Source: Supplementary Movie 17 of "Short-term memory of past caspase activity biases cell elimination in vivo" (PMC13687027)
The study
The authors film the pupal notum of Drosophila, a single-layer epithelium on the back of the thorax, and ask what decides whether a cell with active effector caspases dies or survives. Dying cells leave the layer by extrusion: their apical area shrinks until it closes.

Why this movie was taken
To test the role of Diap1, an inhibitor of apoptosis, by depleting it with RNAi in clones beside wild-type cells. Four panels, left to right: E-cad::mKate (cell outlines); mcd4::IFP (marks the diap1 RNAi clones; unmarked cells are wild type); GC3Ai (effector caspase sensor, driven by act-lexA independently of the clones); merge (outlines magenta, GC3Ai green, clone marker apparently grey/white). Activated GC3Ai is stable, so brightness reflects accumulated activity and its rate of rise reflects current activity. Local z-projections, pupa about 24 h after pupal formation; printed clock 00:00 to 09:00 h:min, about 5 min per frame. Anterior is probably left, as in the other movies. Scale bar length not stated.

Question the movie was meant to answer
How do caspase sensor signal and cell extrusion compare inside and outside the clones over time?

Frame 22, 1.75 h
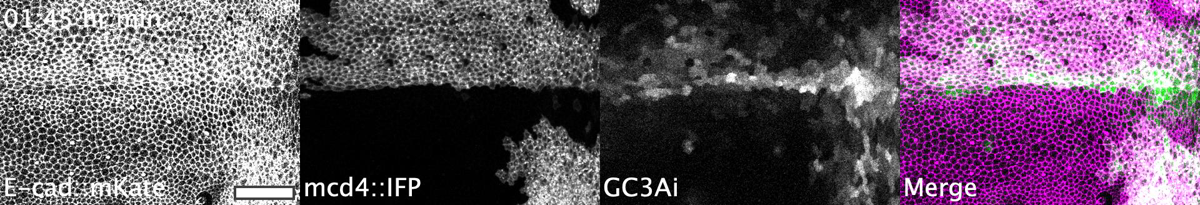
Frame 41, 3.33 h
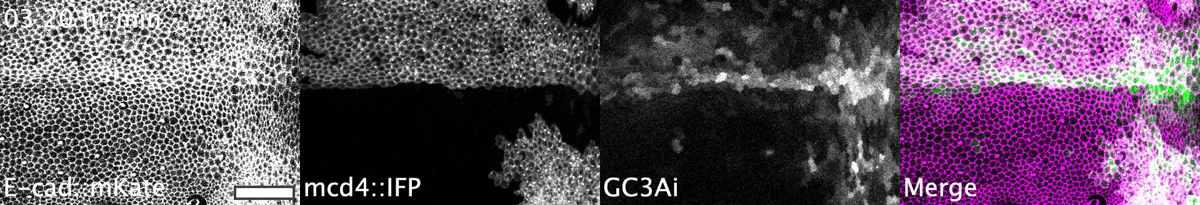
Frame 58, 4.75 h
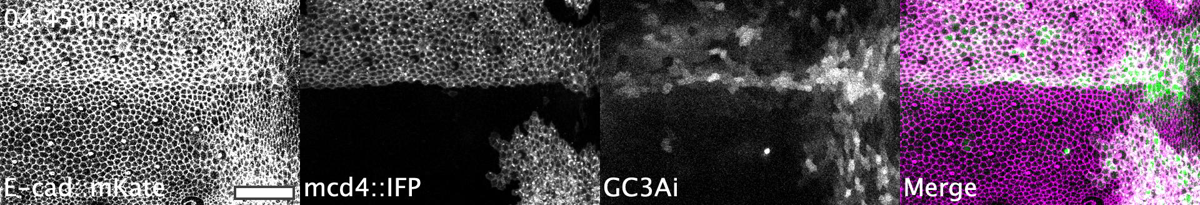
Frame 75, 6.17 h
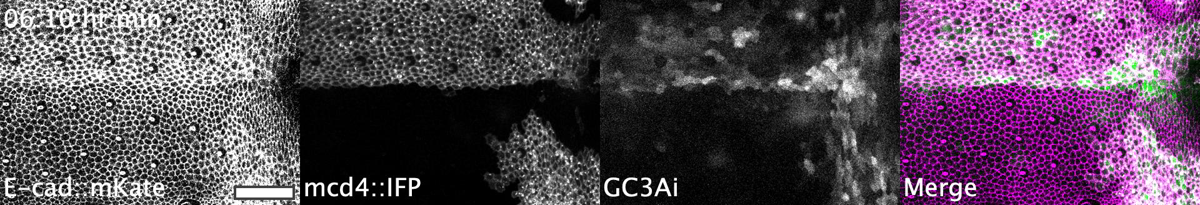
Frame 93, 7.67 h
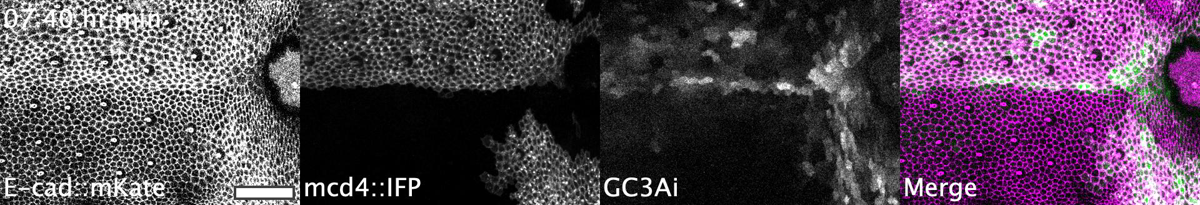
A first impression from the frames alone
The centre of caspase history shifts from the mixed-genotype patch into adjoining mutant cells. Seen: at 0 to 1.5 h the brightest GC3Ai is a compact core at the midline that includes many unmarked cells. From about 2.5 h, cells anterior and lateral to it brighten. By 4.6 h they match the core, and by 6.7 h the brightest cells lie on the anterior-lateral flank. Established: activated GC3Ai is stable, so a lasting relative gain means accumulation. Inference: activation may recruit neighbouring mutant cells from a positive source, with Diap1 loss letting them respond to a shared posterior cue. Tissue flow carrying already bright cells, or a change of sampled depth, could mimic part of this. The notes report the rise but not its ordered spread from the patch.

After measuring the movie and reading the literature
Caspase signal rises beside the posterior midline patch
In one fly pupa, cells lacking a caspase brake brighten beside an already bright patch more often than the normal cells opposite, but normal tissue has the same bright patch and a weaker rise there, and whether activation passes from cell to cell is not settled.

Cells with less Diap1 should turn on effector caspases more easily. The first reader saw the brightest caspase signal move from a patch at the back of the midline into mutant cells beside it, and suggested recruitment by the patch, with Diap1 loss letting cells answer a shared cue.

The brightening is real in this one clone. Followed by optical flow, with carried clone labels 93-99% correct to frame 81, the marked flank rose from 51 to 125 grey levels while the patch stayed level and the outline signal was steady. Around the patch 56 of 93 marked tiles rose. At matched positions 25 of 50 marked tiles rose against 6 of 50 unmarked ones. Bright cells were not simply carried in. The flank leads at 5.5-7 h, later than the reader's 4.6 h for the match.

The patch is where the normal midline stripe meets the normal posterior band. Wild-type Movie 1 makes the same T on both sides, and 40 of 120 matched tiles there also rise. That count cuts both ways: the site is ordinary, but part of the clone's rise may be ordinary too. In the hid RNAi movie 7% of the junction box is bright, against 57-62% in wild type. A hid-dependent cue, amplified by Diap1 loss, is my preferred account at 0.65. The cause is inferred: there is one clone animal, one side, no control clone, and hid was not removed in this clone.

Recruitment is unsettled rather than refuted. Rise time grows with distance from the patch (rho 0.56), but over all 56 tiles distance and posterior position explain it equally (partials 0.30 and -0.28). Anterior tiles fit spread from the patch (0.53, n=24); lateral tiles run the opposite way (-0.72, n=23). Neighbouring tiles in the clone share their timing beyond the linear trend (Moran 0.48 at 7-11 px), which wild type does not show at that lag (all). Blur or a curved gradient could do this, and so could local coupling. Wild type gave no consistent front.

The paper already states the late midline and posterior rise and the ectopic activation in diap1 RNAi clones. Supplementary Fig. 6G, enlarged, shows the bright flank and dim opposite side, and the reply to referees tells them to compare the clone with the symmetric wild-type part. What remains is the time course and its order. The recruitment precedent I opened, PMC3779319, concerns wing discs and Eiger/JNK; the source authors saw no JNK match with the posterior pattern. The finding is mostly ordinary: a normal pattern that appears stronger where the brake is reduced.

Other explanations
1) Recruitment outward from the patch or between neighbours, 0.15. For: t50 rises with distance from the core (rho 0.56-0.60, n=56 tiles), onset rho 0.68 (the threshold is biased by amplitude); anterior tiles keep the order after correcting for x (partial 0.53, n=24); after removing a linear trend, neighbours at 7-11 px stay alike (Moran 0.48, null 0.18), while wild type shows none at that pixel lag (-0.01; pixels differ in size, about 0.86 and 1.19 µm). Against: lateral tiles run in reverse (partial -0.72, n=23); over all 56 tiles distance (0.30) and posterior position (-0.28) do equally well, so the data do not separate them. Blur and curved gradients may add clustering. 2) Ordinary wild-type development with left-right asymmetry, no Diap1 effect, 0.12: for, Movie 1 asymmetry and 40 of 120; against, the 18 of 28 versus 2 of 28 contrast. 3) Depth, folding or gain, 0.05: E-cad steady to frame 76, ratios to two references agree; basal depth untested. 4) Flow carrying bright cells, 0.03: the gain is in tracked tissue.

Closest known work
PMC13687027 (opened, nearest): reports the wild-type late midline and posterior GC3Ai rise, its flattening by hid depletion, and extra activation in diap1 RNAi clones, from this same movie. What is left is only the time course in tracked tissue and its unresolved order. PMC3779319 (passages opened): apoptotic cells induce apoptosis elsewhere in the wing disc through Eiger/JNK; same recruitment idea, different tissue and trigger, not tested here. PMC12992536 (passages opened): regional control of notum cell death by Hbs/Rst, EGFR and hid; same pre-pattern idea, no diap1 RNAi clone or GC3Ai timing in the passages read. PMC9233712 (not opened, search abstract only): caspases and extrusion in the notum.

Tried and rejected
Tissue flow. Exposure flicker (ratios and the no-gain rerun agree). Apical defocus. A single radial source: fails laterally but is not excluded anteriorly; a scan of pseudo-sources gave posterior centres fitting t50 slightly better than the core (0.62 against 0.56), while threshold onset favoured the core (no centre of the grid reached 0.68). A steady posterior-to-anterior front in wild type was sought and not found: signs differ by side and window. Tiles, not segmented cells.

